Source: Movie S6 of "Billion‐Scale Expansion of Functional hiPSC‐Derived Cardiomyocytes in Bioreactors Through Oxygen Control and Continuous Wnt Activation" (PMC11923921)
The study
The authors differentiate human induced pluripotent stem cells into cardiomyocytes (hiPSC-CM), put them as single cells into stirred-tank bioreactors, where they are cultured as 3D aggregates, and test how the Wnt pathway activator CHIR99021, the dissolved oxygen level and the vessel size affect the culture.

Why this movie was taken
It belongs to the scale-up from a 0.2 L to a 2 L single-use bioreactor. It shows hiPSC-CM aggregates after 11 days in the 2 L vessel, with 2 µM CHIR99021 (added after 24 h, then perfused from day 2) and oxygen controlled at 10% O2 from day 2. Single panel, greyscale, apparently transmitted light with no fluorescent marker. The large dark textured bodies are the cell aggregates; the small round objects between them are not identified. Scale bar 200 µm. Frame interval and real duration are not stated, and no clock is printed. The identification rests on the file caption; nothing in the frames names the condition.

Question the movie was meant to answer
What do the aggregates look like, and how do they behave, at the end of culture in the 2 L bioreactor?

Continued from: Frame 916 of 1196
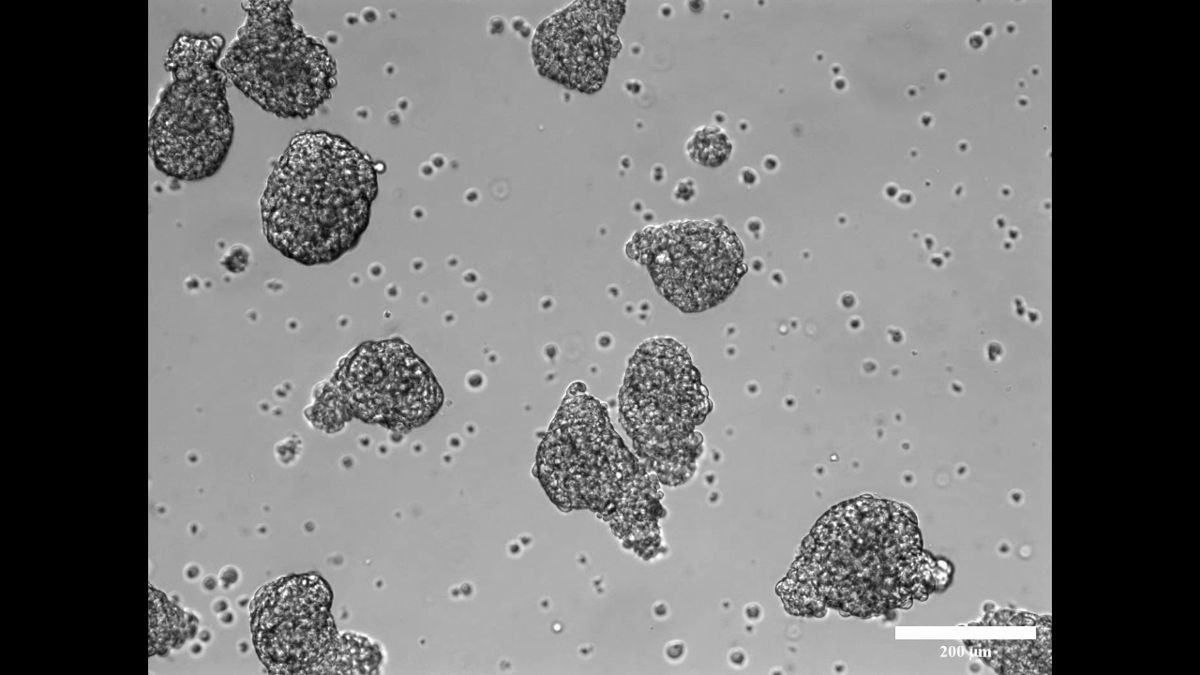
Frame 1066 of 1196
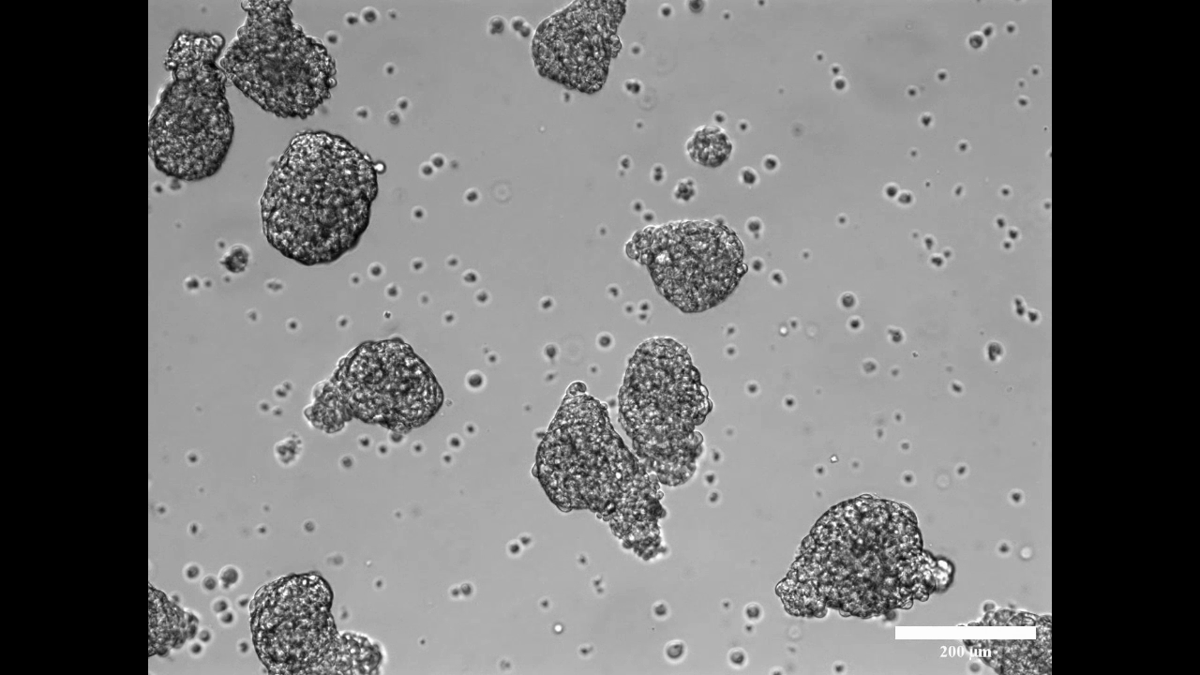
The dome-shaped aggregate beats for the first time in the movie. It starts at about frame 1001 and peaks at 1019, when its bright side protrusion swings about 2 µm; it is half relaxed by about 1045 and still creeping back at 1066. A single late beat shows that long stillness does not mean the tissue cannot contract.

The aggregate with the bright patch beats a third time at about 919-979, some 400 frames after its second. The bowl-shaped aggregate contracts from about 995, the oval partner from about 1011 and the small round cluster from about 1019, and the pear-shaped aggregate peaks near 1063, after a pause of only about 215 frames compared with nearly 400 before. Rhythm is therefore steady in some tissues and irregular in others. Several onsets cluster near frame 1000, but their earlier beats were not aligned, so chance is the simplest explanation.

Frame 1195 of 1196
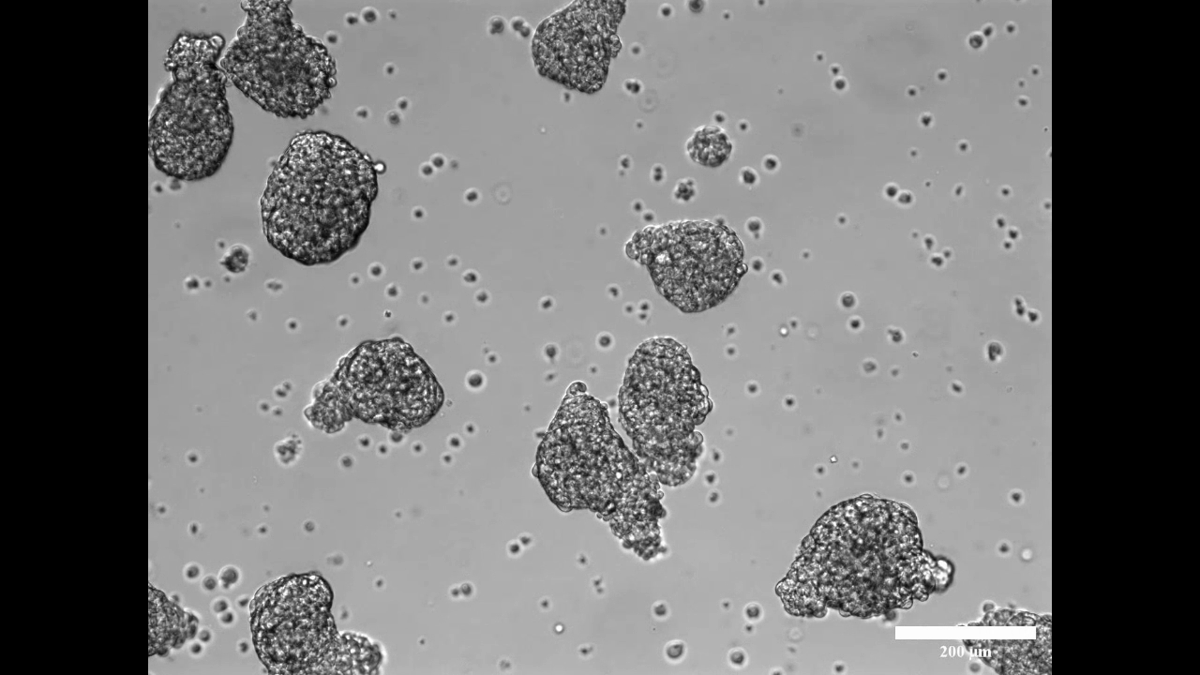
Beating continues to the end of the recording. The pear-shaped aggregate relaxes by about frame 1107. The aggregate with the knobbly lobe contracts a third time from about 1135, peaks near 1161 and is still relaxing at 1195, and the one partly hidden by the scale bar peaks at about 1165. The rounded aggregate and the oval partner rest, which their long cycles allow. Aggregate borders remain intact.

If playback is about 30 frames per second in real time, the movie spans roughly 40 seconds and individual tissues beat about once to eight times a minute, with each visible twitch lasting about one to three seconds. In other work, larger bioreactor-grown cardiac organoids averaged about 16 beats a minute (PMC11251028). Cooling, immaturity or sustained Wnt activation could each slow the pacemaking. The movie supports intact, spontaneously contracting tissue after 11 days, but does not show whether the cells are dividing.

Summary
After 11 days, the hiPSC-derived cardiomyocytes form cohesive aggregates, mostly 130-200 µm across, with smooth, lobed or touching shapes, and they beat. Ten aggregates or clusters contract visibly, 32 times in all: the oval partner and the round 60 µm cluster five times each, the bowl-shaped and pear-shaped aggregates four, the bright-patch, knobbly-lobed and scale-bar aggregates three, the rounded and domed ones two, and the dome-shaped one once. Each beat moves tissue by only about 0.5-3 µm, rises in about 10-40 frames and returns more slowly, as expected for calcium release followed by reuptake.

Onsets are staggered, so aggregates without shared gap junctions probably follow their own pacemakers. In the touching pair, the oval partner shortens by about 1.6% while the tailed partner is displaced with almost no deformation. The pear-shaped aggregate's neighbour also moves slightly with its beats.

Free cells move less than about 0.1 µm during the beats sampled, though a few defocused bodies drift slowly by up to about 30 µm. Real time is unknown; roughly 40 seconds assumes ordinary video rate.

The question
The movie answers both parts. Structure: frames 1 and 1195 show cohesive aggregates of varied shape, with many small round bodies between them and no fusion or break-up.

Behaviour: the aggregates contract spontaneously, slowly and out of step, about one to eight times a minute if playback is 30 frames per second. Frames 5, 35 and 131 show the rounded aggregate at rest, contracted and nearly at rest again; frames 137, 167 and 235 do so for the bright-patch aggregate; frames 61, 89 and 141 for the oval partner. The study's Supplemental Movie 4 (STB_Agg) shows similar spaced transients. Contractile function is therefore retained in the 2 L vessel, but one movie cannot say how CHIR99021, oxygen or vessel size changes beat rate or strength, nor whether the cells are dividing.

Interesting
1. Rhythms differ between neighbours: the oval partner fires every 230-250 frames, the rounded aggregate about every 590, and the pear-shaped one after pauses of about 215 to 400. Independent pacemakers are well supported; why rates differ is not. Timed calcium imaging at 37 °C, with and without pacing, would show whether pacemaker content, size or cooling sets the rate.

2. The tailed partner is moved but does not visibly shorten when its neighbour beats. It may be electrically separate, or contain few contractile cells. Confidence is moderate. Calcium imaging across the cleft, with connexin 43 and troponin T staining, would separate these.

3. Beating persists under continuous CHIR99021, although GSK3 inhibition represses sarcomere build-up in other hiPSC-CM cultures, which nevertheless stayed contractile (PMC11784517). Small displacements could reflect that immaturity or simply dense tissue. Measuring force, α-actinin order and Ki-67 before and after withdrawal would test this. A clump of a few cells beside the rounded aggregate may also twitch by about 0.2 µm roughly every 75 frames, close to the detection limit.

